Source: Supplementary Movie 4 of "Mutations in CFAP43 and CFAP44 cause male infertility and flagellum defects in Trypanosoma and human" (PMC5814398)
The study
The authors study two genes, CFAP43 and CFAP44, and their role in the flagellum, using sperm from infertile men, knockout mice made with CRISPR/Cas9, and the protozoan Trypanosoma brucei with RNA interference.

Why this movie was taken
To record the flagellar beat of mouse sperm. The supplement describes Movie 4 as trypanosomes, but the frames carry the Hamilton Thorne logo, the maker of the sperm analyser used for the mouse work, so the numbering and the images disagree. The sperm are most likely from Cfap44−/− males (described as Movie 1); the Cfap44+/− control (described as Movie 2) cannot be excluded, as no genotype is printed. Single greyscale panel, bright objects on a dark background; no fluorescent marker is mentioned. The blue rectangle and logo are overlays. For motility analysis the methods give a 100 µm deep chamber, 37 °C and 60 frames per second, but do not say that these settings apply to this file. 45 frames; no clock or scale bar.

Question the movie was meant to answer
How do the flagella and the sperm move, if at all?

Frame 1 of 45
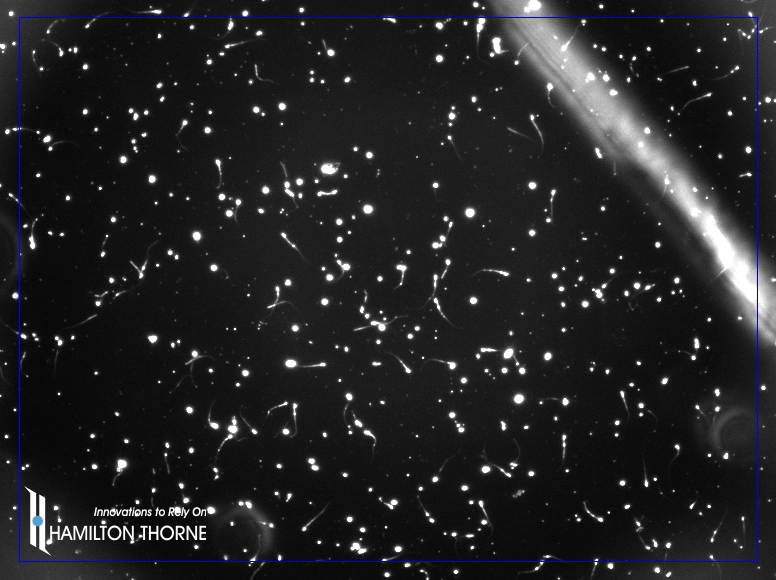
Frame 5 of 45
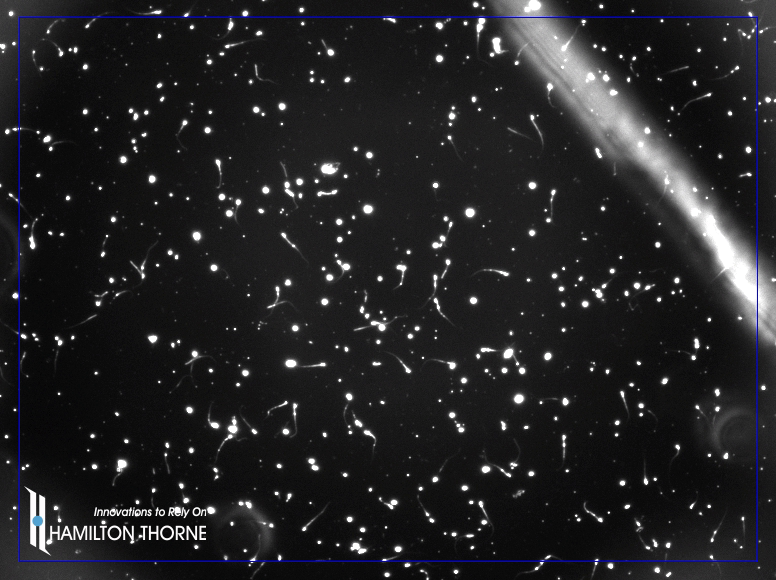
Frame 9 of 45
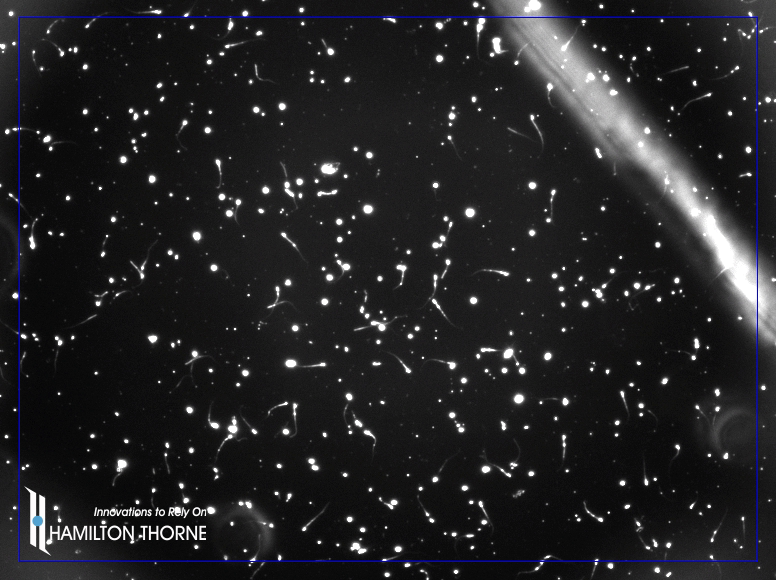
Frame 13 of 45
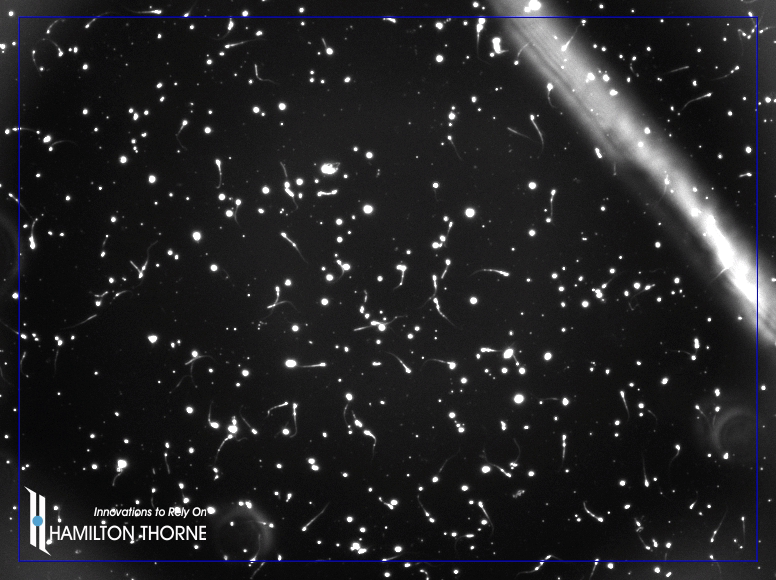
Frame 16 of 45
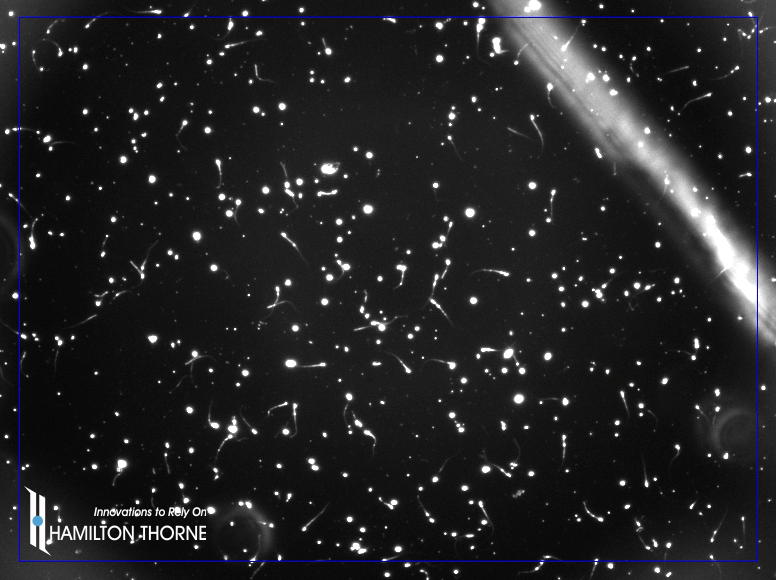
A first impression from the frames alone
The bends keep a nearly constant rhythm although the bending side is not constant. Seen in the movie: bends peak near frames 6, 14, 20-21, 27, 33 and 39-40. All are to the same side except 20-21, which arches fully to the opposite side. Treated as one series, the intervals are about 8, 6.5, 6.5, 6 and 6.5 frames. The large two-sided cycle of about 13 frames therefore lasts roughly two one-sided intervals. The earlier notes called this beat irregular, but the timing looks fairly regular and mainly the side and amplitude vary. Known: a normal flagellar cycle alternates dynein activity between opposite sides of the axoneme. Guess: when to bend and which side to bend may be partly separable here, with an intact oscillator and a faulty side choice, as in period doubling. That would be a specific idea about what a dynein tether does. There is only one reversal, timing is limited to whole frames, and the cell is touching another.

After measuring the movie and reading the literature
Nearly regular sperm twitches, one bending backwards
One mouse sperm, probably lacking CFAP44 and unable to swim, twitched its tail roughly every six to eight frames, and one of six timed twitches bent the opposite way, just as the head shifted sideways against a neighbouring cell.

What cannot be claimed comes first. Bending side was measured in one cell, which reversed once. No control, free or second knockout cell was traced for bending side. Whether timing and side are controlled separately, and whether CFAP44 matters, is untested.

The cell lies near the centre with its head against a neighbour's tail; its proximal flagellum twitches while the distal part moves little. The files appear misnumbered: filed Movie 5 shows swimming sperm and Movies 1-3 trypanosomes, so this movie is probably the Cfap44 knockout.

The reader's timing holds. Forward bends of 16-33 degrees peak at frames 5.6, 13.5, 27.1, 33.0 and 39.5, and one opposite bend of 29 degrees at 20.4, with noise about 1 degree. The five pooled intervals are 7.9, 6.9, 6.7, 5.9 and 6.5 frames, CV 0.11; without the reversal CV is 0.42. Drift and repeated frames are excluded.

Several measurements go against a strict clock with free choice of side. Frame 1 ends an unlisted bend, implying an interval near five frames. The head moves about four pixels sideways during the reversal and rests 1.2 pixels from its earlier place. All three later cycles have negative troughs, so they are not purely one-sided. Chance alone places a reversal within the normal interval range about a third of the time.

The contact explanation has weaknesses too. Head shift may be the result of the bend. The first bend after the reversal is the largest forward one, and later bends shrink overall rather than just shifting. A small neighbour shift and a head-brightness dip also occur as the reversal starts. In the reader's favour, the usual small recoil comes at 16.3, before the full reversal at 20.4, so the reversal falls at the next beat's time. A single slow two-sided cycle would look the same.

The paper reports only 'small vibrations' and zero motility; Fig. 6 shows disordered axonemes, a possible but untested source of asymmetry. Nearest known: tethered mouse sperm have asymmetric beats with variable cycle times, even in wild type. Normal algal flagella also have noisy intervals. What remains new is one opposite bend near its expected time in one cell.

Verdict: observation confirmed with corrections; mechanism undecided. Many isolated head-held knockout and control sperm, filmed for seconds at high speed, would decide it.

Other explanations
1) Intact clock with a separate side choice (the first reader's guess), about 12%. For: reversal 6.88 frames after and 6.74 before its neighbours; a weak recoil at frame 16.3, 2.8 frames after the bend (other cycles 2.8-4.3), precedes it, so the large reversal is not just that recoil. Against: 1 event; loose slot agreement by chance 34%; head shift at the same time; interval range about 5 to 7.9. Mechanism untested.
2) One ordinary two-sided cycle run slowly, about 20%. For: a symmetric alternating beat places the reverse bend midway by construction. Against: the cycle would have to double in length once only.
3) Roll of the sperm and back, about 3%. Head intensity stays at 0.87-1.09 of its mean with no clear two-state switch, although it dips to 0.87-0.92 in frames 17-19, just before the reversal, and correlates with bend size (0.52). Out-of-plane motion is not excluded.
4) Neighbour drives the cell, about 2%. Correlation with neighbour position at most 0.21 in magnitude over lags -4 to +4. Against this dismissal: the neighbour does shift about 0.4 px during frames 15-19, when the reversal begins.
5) Drift, vibration or repeated frames: excluded. Aliasing unlikely, as each bend spans about 3-5 frames, but not excluded at this frame rate.

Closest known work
NEAREST: PMC8159377 (tethered mouse sperm; passages opened). Same: head-held mouse sperm, asymmetric mean shape, mean frequency about 7.2 Hz, large variability of cycle times, in wild type and Crisp2 knockout. Left as new: one bend of opposite sign near the expected time in 1 probable Cfap44-/- cell.
PMC5814398 (source; opened): 'small vibrations' only.
PMC12637542 (Leishmania; passages opened): CFAP43 and CFAP44 deletions broadly phenocopy the swimming defect of dynein f loss, which gives low frequency and high static angle; different organism, side of single beats not in the passages read.
PMC6208767 (Tetrahymena Fap43/Fap44; passages opened): smaller strokes, some immotile or rotating cilia.
PMC4354980 (mouse sperm; passages opened): loose attachment to surfaces or other cells, asymmetric beat, rolling tied to beat frequency.
PMC7616081 (Chlamydomonas; passages opened): fluctuating interbeat intervals in normal flagella.
PMC10063217 (curvature-switch model; passages opened): timing and side coupled through a curvature threshold.
PMC5680276 and PMC6249098: abstracts only. PMC5921573: could not be opened.

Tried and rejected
Repeated frames and drift: rejected. Neighbour as driver: correlation at most 0.21, though a 0.4 px shift accompanies the start of the reversal. Roll: no clear two-state brightness change, with a dip at frames 17-19. Six other twitching objects: head position only; the one at (65,52) has main maxima at frames 3, 12, 21, 31, 39 (spacing 8-10) with smaller ones between, at sub-pixel amplitude; the others are sparse or irregular; none correlates with the target (|r| at most 0.18). Control frequency from filed Movie 5: median lateral head period about 4.3 frames, but about 15 of 54 tracks gave low-frequency values, so rough only. Period doubling: not supported, as 1 event gives no repeated alternation.

